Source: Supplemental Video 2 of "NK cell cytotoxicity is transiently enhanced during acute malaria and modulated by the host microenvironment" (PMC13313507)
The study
The authors sort NK cells from the blood of patients with Plasmodium falciparum malaria, during illness and up to 12 months after treatment, and co-culture them with a human tumour cell line in microwell chips to follow individual contacts between NK cells and targets.

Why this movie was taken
It is one of the example movies for the reporter assay. Targets are A498 kidney carcinoma cells (A498 GBDR) stably expressing GFP and mCherry, both held outside the nucleus, so intact cells have yellow cytoplasm and an unstained nucleus. Cleavage by caspase-8 (death receptor route) frees GFP (green) to enter the nucleus; cleavage by granzyme B frees mCherry (red). NK cells are smaller and unlabelled. Panels: left, GFP + mCherry; middle, brightfield; right, merge. A white arrow marks one cell in the first frame. Wide-field imaging, 10× objective, every 5 min; printed clock (h:min:s) 00:00:00 to 02:55:00. No scale bar; donor, time point and stimulation for this movie are not stated.

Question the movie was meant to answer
What happens to the target cells over time, and does either reporter colour change its location within them?

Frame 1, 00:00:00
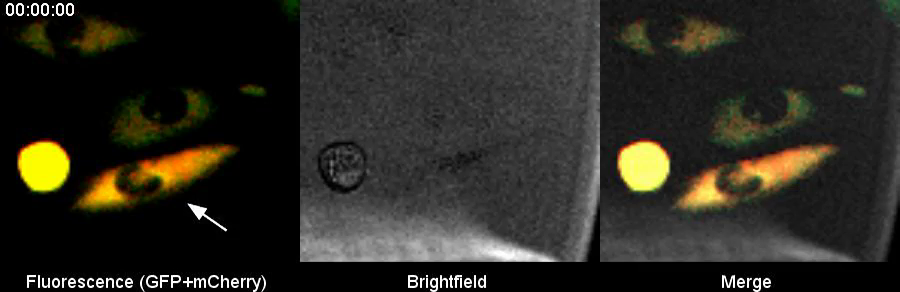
NK cells kill by two routes, and these A498 carcinoma cells are built to report which one reaches them. In one, an NK cell secretes perforin and granzymes into the contact, and granzyme B entering the target cuts its substrate, freeing mCherry to enter the nucleus. In the other, ligands such as FasL or TRAIL engage death receptors and activate caspase-8, which frees GFP instead. Until cleavage, both proteins are held outside the nucleus, so the nucleus itself is the readout.

At the start, the arrowed target is intact by this measure: it is spread into an elongated, adherent spindle, with both reporters in its cytoplasm and a largely dark nucleus. The weak signal crossing that nucleus is probably cytoplasm above or below it, since wide-field imaging collects out-of-focus light. Two dimmer neighbours, probably expressing less reporter, also keep dark nuclei, so neither protease has detectably acted in these three cells.

The fourth cell is round, granular in brightfield and intensely fluorescent. Rounding concentrates the reporters in a thicker cell, but it could reflect mitosis, poor attachment or early death, and saturation hides its nucleus. I cannot confidently identify an NK cell, so no contact can be assigned yet.

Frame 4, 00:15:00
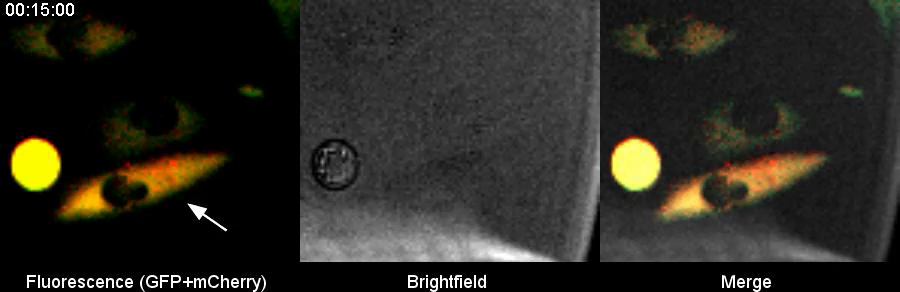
The arrowed target has not registered a lethal hit in these 15 minutes. GFP and mCherry both stay in its cytoplasm, and its nucleus has become more clearly dark as the weak signal across its middle fades. Cleavage by either protease should do the opposite and fill the nucleus, so this supports the earlier reading that the signal came from cytoplasm above or below it. The nucleus now shows two dark lobes, probably a deeply indented nucleus or two nuclei side by side, with thin cytoplasm shifting over the cleft.

The cell keeps its spread spindle shape, with no rounding or blebbing that would suggest death. Both dim neighbours also keep dark nuclei. The round cell stays round and granular without respreading or dividing, which leaves its state unresolved. No NK cell can be confidently seen, so the targets may still be uncontacted, though a recent or sublethal contact that has not yet produced detectable cleavage cannot be excluded.

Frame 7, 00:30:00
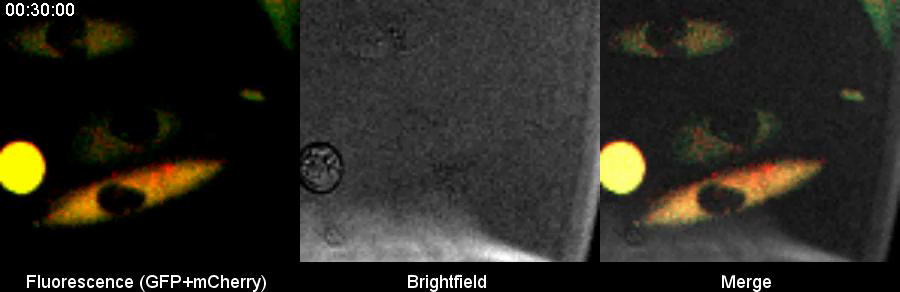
A candidate NK cell has now come close to the arrowed target. At 00:30, brightfield shows a small, unlabelled, roundish body just beyond the target's spindle tip, less than half as wide as the round A498 cell. Its size and lack of reporter fit a lymphocyte, though debris is possible. The target's tip has extended slightly toward it, and a tiny fluorescent fleck lies just off the tip, perhaps a thin process or a shed fragment. Contact is plausible but not resolved.

No killing signal has followed: GFP and mCherry remain cytoplasmic in the target and its two dim neighbours. The target's two dark nuclear lobes have gradually become one oval as the overlying signal cleared, so a single nucleus partly masked by cytoplasm now seems likelier than two nuclei.

The round cell has shifted away without respreading, consistent with weak attachment, but its state remains unresolved.

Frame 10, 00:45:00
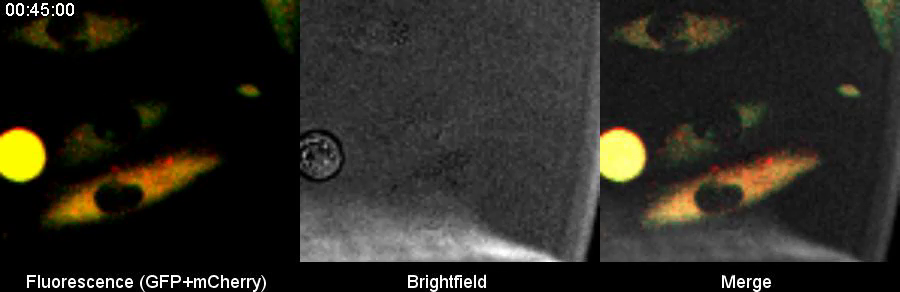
The arrowed target is now being passed at close range by a moving candidate NK cell, without a detectable lethal hit. The small body seen off the spindle tip at 00:30 lies just beyond that tip at 00:35, then against the target's lower edge at 00:40, where the margin forms a small spike, and more faintly farther along the same side, below the nucleus, at 00:45. Steps of up to about one rounded-cell width every five minutes along the target fit an NK cell crawling and scanning better than drifting debris, although the body carries no label. Contact is plausible at 00:40, but the body does not stay in one place, so a stable synapse is not shown.

The tip nearest the body pulls back and becomes blunt by 00:35, leaving the fluorescent fleck behind, probably as a retraction remnant. It re-extends by 00:45, which fits reversible edge remodelling, whether provoked by contact or spontaneous, rather than apoptotic shrinkage. GFP and mCherry remain excluded from the target's nucleus, so neither caspase-8 nor granzyme B activity is detectable. Both dim neighbours keep dark nuclei, and the round cell remains unspread.

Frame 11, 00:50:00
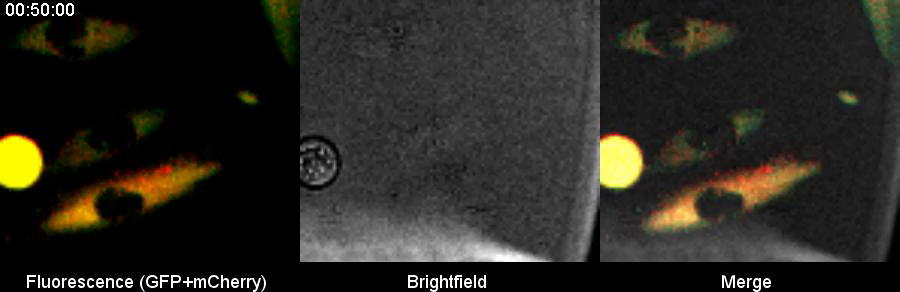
The arrowed target still shows no sign of either killing pathway. GFP and mCherry stay outside its nucleus, and the cell keeps its full spread length, with the re-extended tip holding its shape. The tip's earlier withdrawal therefore looks like passing edge remodelling rather than the start of collapse. Only a faint rim of cytoplasm lies along one side of the nucleus, and the small notch in the nuclear outline is probably overlying cytoplasm moving over it.

The redder fringe on the target's upper margin should not be read as granzyme B activity: the round cell has a similar fringe on the same side, so a slight offset between channels is likely, and cleaved mCherry would be expected to accumulate in the nucleus.

Both dim neighbours keep dark nuclei, and the round cell remains unspread. The candidate NK cell is faint but can be followed: it has moved on from below the nucleus to lie close beside the target's long arm at 00:50. It is still travelling rather than stopping, so the lack of cleavage fits a brief scanning contact, or a signal too recent for the reporter to show.

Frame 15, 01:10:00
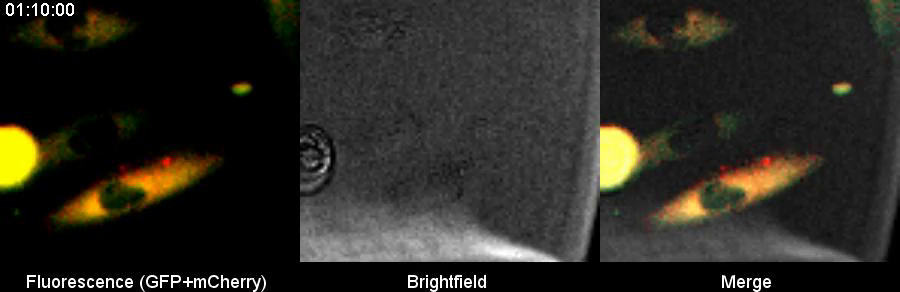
The arrowed target is now showing what may be the first sign of the death receptor route. Its nucleus, still almost black at 00:55, has taken on a faint, diffuse GFP signal from about 01:00. By 01:10 the darkest lobe reaches roughly a quarter of the cytoplasmic GFP level, while mCherry there stays near a twentieth of its own. Cytoplasm lying over the nucleus should add both reporters, so GFP alone suggests that caspase-8 has begun to free it. The nearest dim neighbour's nucleus stays black, which argues against a general rise in background. The target remains spread without blebbing.

The candidate NK cell runs close along the long arm at 00:55, lies off its tip at 01:00 and is a small round body beyond it at 01:05. GFP entry thus follows a close pass that began about 20 minutes earlier, which suits a death ligand signal but does not prove that this cell delivered it.

The round cell appears to swell, its diameter growing by about a fifth between 00:50 and 01:10 as its brightfield texture turns into rings. Swelling would favour loss of volume control in a dying cell over mitosis, though a rise out of focus could contribute. The mCherry-rich spots on the target's upper margin persist outside the nucleus and are probably vesicles.

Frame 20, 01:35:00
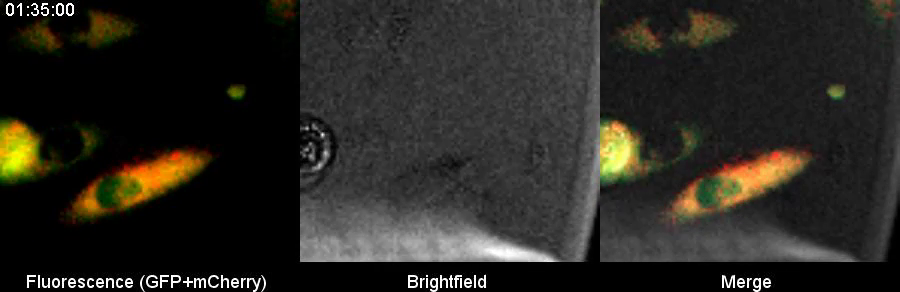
The arrowed target now gives stronger evidence that caspase-8 is active. GFP rises gradually in its nucleus from 01:10 and by 01:35 tints the whole oval, reaching about half the cytoplasmic level in the darker lobe, where little cytoplasm overlies it. mCherry does not accumulate there, so granzyme B cleavage remains undetected. The nearest neighbour's nucleus stays black, arguing against a background rise. A gradual build-up fits continuing cleavage, probably downstream of a death receptor; in HeLa targets caspase-8 reporter cleavage needed the receptor CD95 and did not follow from granzyme B alone (PMC6092488).

The target has drawn in both tips and shortened modestly, mainly at the nuclear end, but shows no blebbing. This may be early loss of adhesion, or ordinary edge remodelling.

The round cell loses its saturated fluorescence from about 01:20, after its apparent swelling, while its brightfield outline persists. Swelling followed by reporter leaking through a failing membrane is likely, favouring a dying cell over mitosis, though its cause is unknown.

A faint body lies near the target's upper margin at 01:15 and off its long-arm tip at 01:35. It may be the same candidate NK cell circling the target, but its path between is too faint to be sure, and no lasting contact is resolved.

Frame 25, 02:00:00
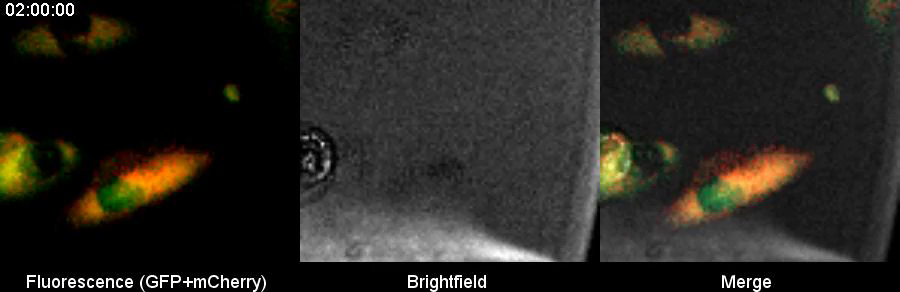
Caspase-8 activity now looks convincing in the arrowed target, because GFP keeps building in its nucleus. The darker lobe holds near half the cytoplasmic GFP level until 01:55 and reaches about four fifths by 02:00, while mCherry still does not accumulate there. A net increase over an hour fits continuing cleavage rather than cytoplasm drifting over the nucleus, so this points to death receptor signalling without detectable granzyme B activity.

The target remains a spread spindle with no blebbing, so the signal has not yet led to visible collapse. From about 01:45 a faint, mCherry-dominated veil spreads outward from its upper margin beside the nucleus. This is probably a thin protrusion or membrane fragments, so my vesicle reading of the red spots is now less certain.

The nearest neighbour draws in toward the round cell but keeps a largely dark nucleus. The round cell dims further, consistent with reporter leakage.

A candidate NK cell travels back along the target: one small round body lies beside the long-arm tip at 01:40, close against the lower edge at 01:45 and 01:50, then past the nuclear end by 02:00. Contact is plausible but brief, and since nuclear GFP was already present, this pass cannot have started the signal.

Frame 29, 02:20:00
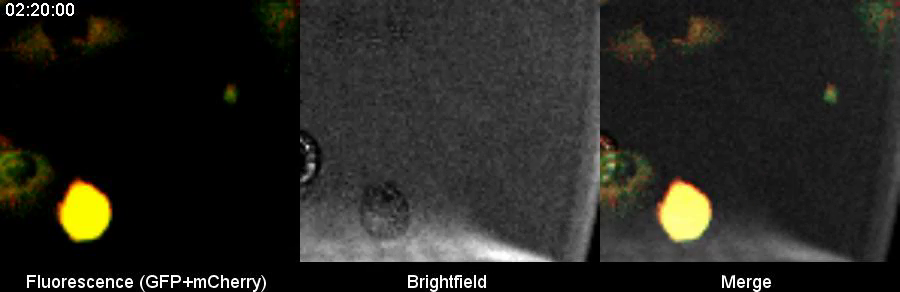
The arrowed target now collapses, probably entering the execution phase of apoptosis. GFP keeps strengthening in its nucleus, reaching the cytoplasmic level by 02:15 while the cell stays a spread spindle. Within the next five minutes, it pulls in its long arm and rounds up near the former nuclear end, becoming a compact, granular body in brightfield. This comes about 75-80 minutes after nuclear GFP first appeared. A slow build-up followed by abrupt collapse fits caspase-8 switching on executioner caspases, which in other cells activate ROCK1 to drive actomyosin contraction (PMC8087448). Mitotic rounding could look similar, but the preceding nuclear GFP favours death.

Rounding concentrates both reporters, so the saturated signal hides the nucleus and is not evidence of granzyme B; mCherry had not accumulated there by 02:15. The retained fluorescence suggests a still largely intact membrane. The target now resembles the round cell at 00:00, supporting early death for that cell.

The nearest neighbour's nucleus fills with a haze from 02:05 to 02:15 that weakens at 02:20. It overlaps the leaking round cell, and at 02:15 the haze contains both reporters, so overlap is likelier than caspase-8 cleavage. The candidate NK cell moves away from the target by 02:10 and none is seen attached at 02:20, so collapse needs no visible continuing contact.

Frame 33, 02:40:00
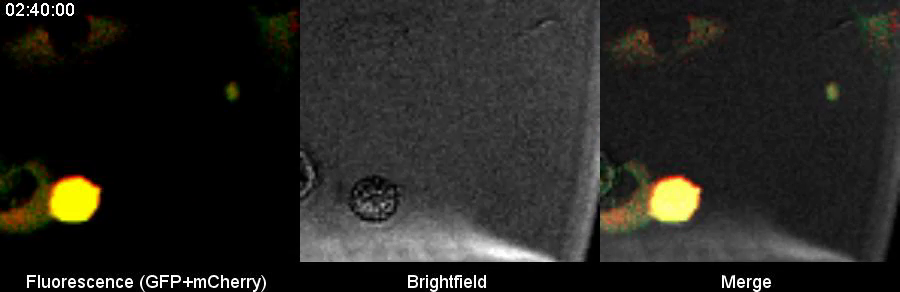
The arrowed target stays in the collapsed state and compacts further, as expected of a cell completing apoptosis. Most of the remaining shrinkage comes by 02:25, when its last angular corners draw in. It then keeps a nearly constant size while its brightfield texture becomes coarser and its outline sharper, probably from condensing contents and a thicker, less attached body. It shifts against the adjacent spread cell, which fits lost anchorage. A small bump at 02:40 could be a bleb, but one frame cannot establish this. The cell neither divides nor respreads, which adds modest support for death over mitosis.

Its reporters remain saturated, so the membrane probably still holds them, unlike the earlier round cell, and the nucleus cannot be read.

The adjacent cell keeps a spread body and a dark nucleus; the GFP haze over part of that nucleus at 02:20 clears, so it was probably overlying material rather than caspase-8 cleavage. Touching the dying target has not triggered detectable cleavage. No NK contact is resolved.

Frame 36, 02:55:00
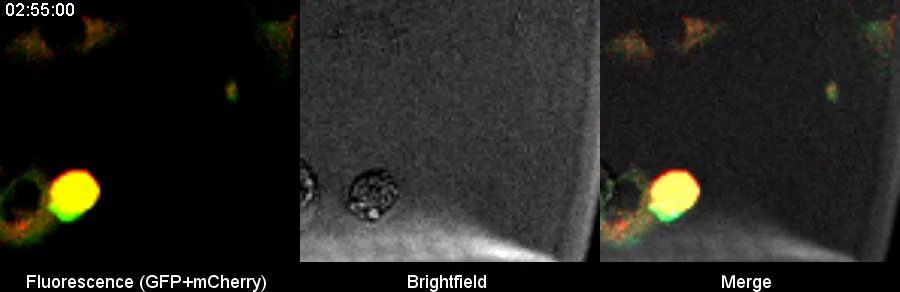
The dying target now appears to bleb, adding to the case for apoptosis over mitosis. From 02:45 a small cap appears on its lower side and grows through 02:55, where brightfield shows a matching bright bulge from 02:50. Blebs in other apoptotic cells form where contracting cortical actomyosin lets cytoplasm push out the membrane. The small bump of 02:40 fades, so it may have been a transient bleb or a retraction remnant.

The cap is dominated by GFP, perhaps because caspase-8 has freed GFP to spread into it more readily than mCherry. Channel offset may add to this contrast but should not make the cap grow, and its composition cannot by itself identify the protease.

The main body remains saturated, so gross membrane failure is unlikely by the end. The adjacent cell stays spread with a dark nucleus. Overall, nuclear GFP before collapse supports the death receptor route, without detectable granzyme B activity. A candidate NK cell passed along the target just before the signal appeared, but a lasting contact was never resolved, so its responsibility remains unproven.

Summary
NK cells can kill by engaging death receptors, which activate caspase-8, or by delivering granzyme B through perforin. In these A498 targets, caspase-8 frees GFP to enter the nucleus and granzyme B frees mCherry. The arrowed target is spread with both reporters essentially outside its nucleus through 00:50. A small unlabelled body, probably an NK cell, reaches its tip by 00:30-00:35 and travels along its lower side through 00:55 without stopping. From about 01:00 faint GFP enters the nucleus and builds until 02:15 without matching mCherry, so caspase-8 was probably active for over an hour while the cell stayed spread. The same or a similar body passes back along the target at 01:40-01:50 and has left by 02:10. Between 02:15 and 02:20 the target abruptly retracts and rounds, then compacts and by 02:55 forms a probable bleb, as expected if executioner caspases drive contraction and loss of adhesion. It keeps its bright reporters, so its membrane has probably not grossly failed. A second cell, round from the start, appears to swell until 01:10 and loses its fluorescence from about 01:20. The nearest neighbour's nucleus looks hazy while it overlaps that cell, but is dark again by 02:40 even when touching the dying target.

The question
The movie answers this partly. The arrowed target goes from spread to collapsed, probably by apoptosis, and GFP changes location first. The nucleus excludes both reporters at 00:45, holds faint GFP at 01:10, about four fifths of the cytoplasmic level at 02:00 and a similar level to the cytoplasm at 02:15, while mCherry does not detectably accumulate. The collapse is clear at 02:20 and the probable bleb at 02:55. This supports the death receptor route in one cell. After 02:20 saturation hides the nucleus, so late granzyme B activity cannot be excluded. The nearest neighbour shows no lasting nuclear entry. GFP entry follows the candidate NK cell's first close pass by about 20 minutes, but without a resolved stable contact or a no-NK control, the movie cannot show that this cell triggered the death.

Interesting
1. The target stays spread for about 75-80 minutes after nuclear GFP appears, then collapses within five, after the candidate NK cell has left. Caspase-8 may build up slowly until mitochondrial amplification trips executioner caspases, as described for TRAIL-treated cells (PMC4461398). The delay is fairly certain, the mechanism a guess. Adding a caspase-3 sensor and a mitochondrial potential dye, with and without BCL-2 overexpression, would test it.

2. The cell that was round at the start appears to swell by about a fifth in diameter, then loses its reporters yet keeps its brightfield outline, whereas the arrowed target stays bright for at least 35 minutes after collapse. The round cell may have reached secondary necrosis. The dimming is clear, its cause only probable, and a focus change could exaggerate the swelling. A membrane-impermeant DNA dye, with exposures short enough to avoid saturation, would show leakage.

3. mCherry-rich spots are visible on the target's upper margin from about 00:20, before nuclear GFP and before the candidate NK cell arrives. They may be lysosomes or autophagosomes, where acid quenches GFP but spares mCherry. My confidence is low, since channel offset contributes. Lysosomal dye, bafilomycin and higher-resolution, aligned imaging would help.

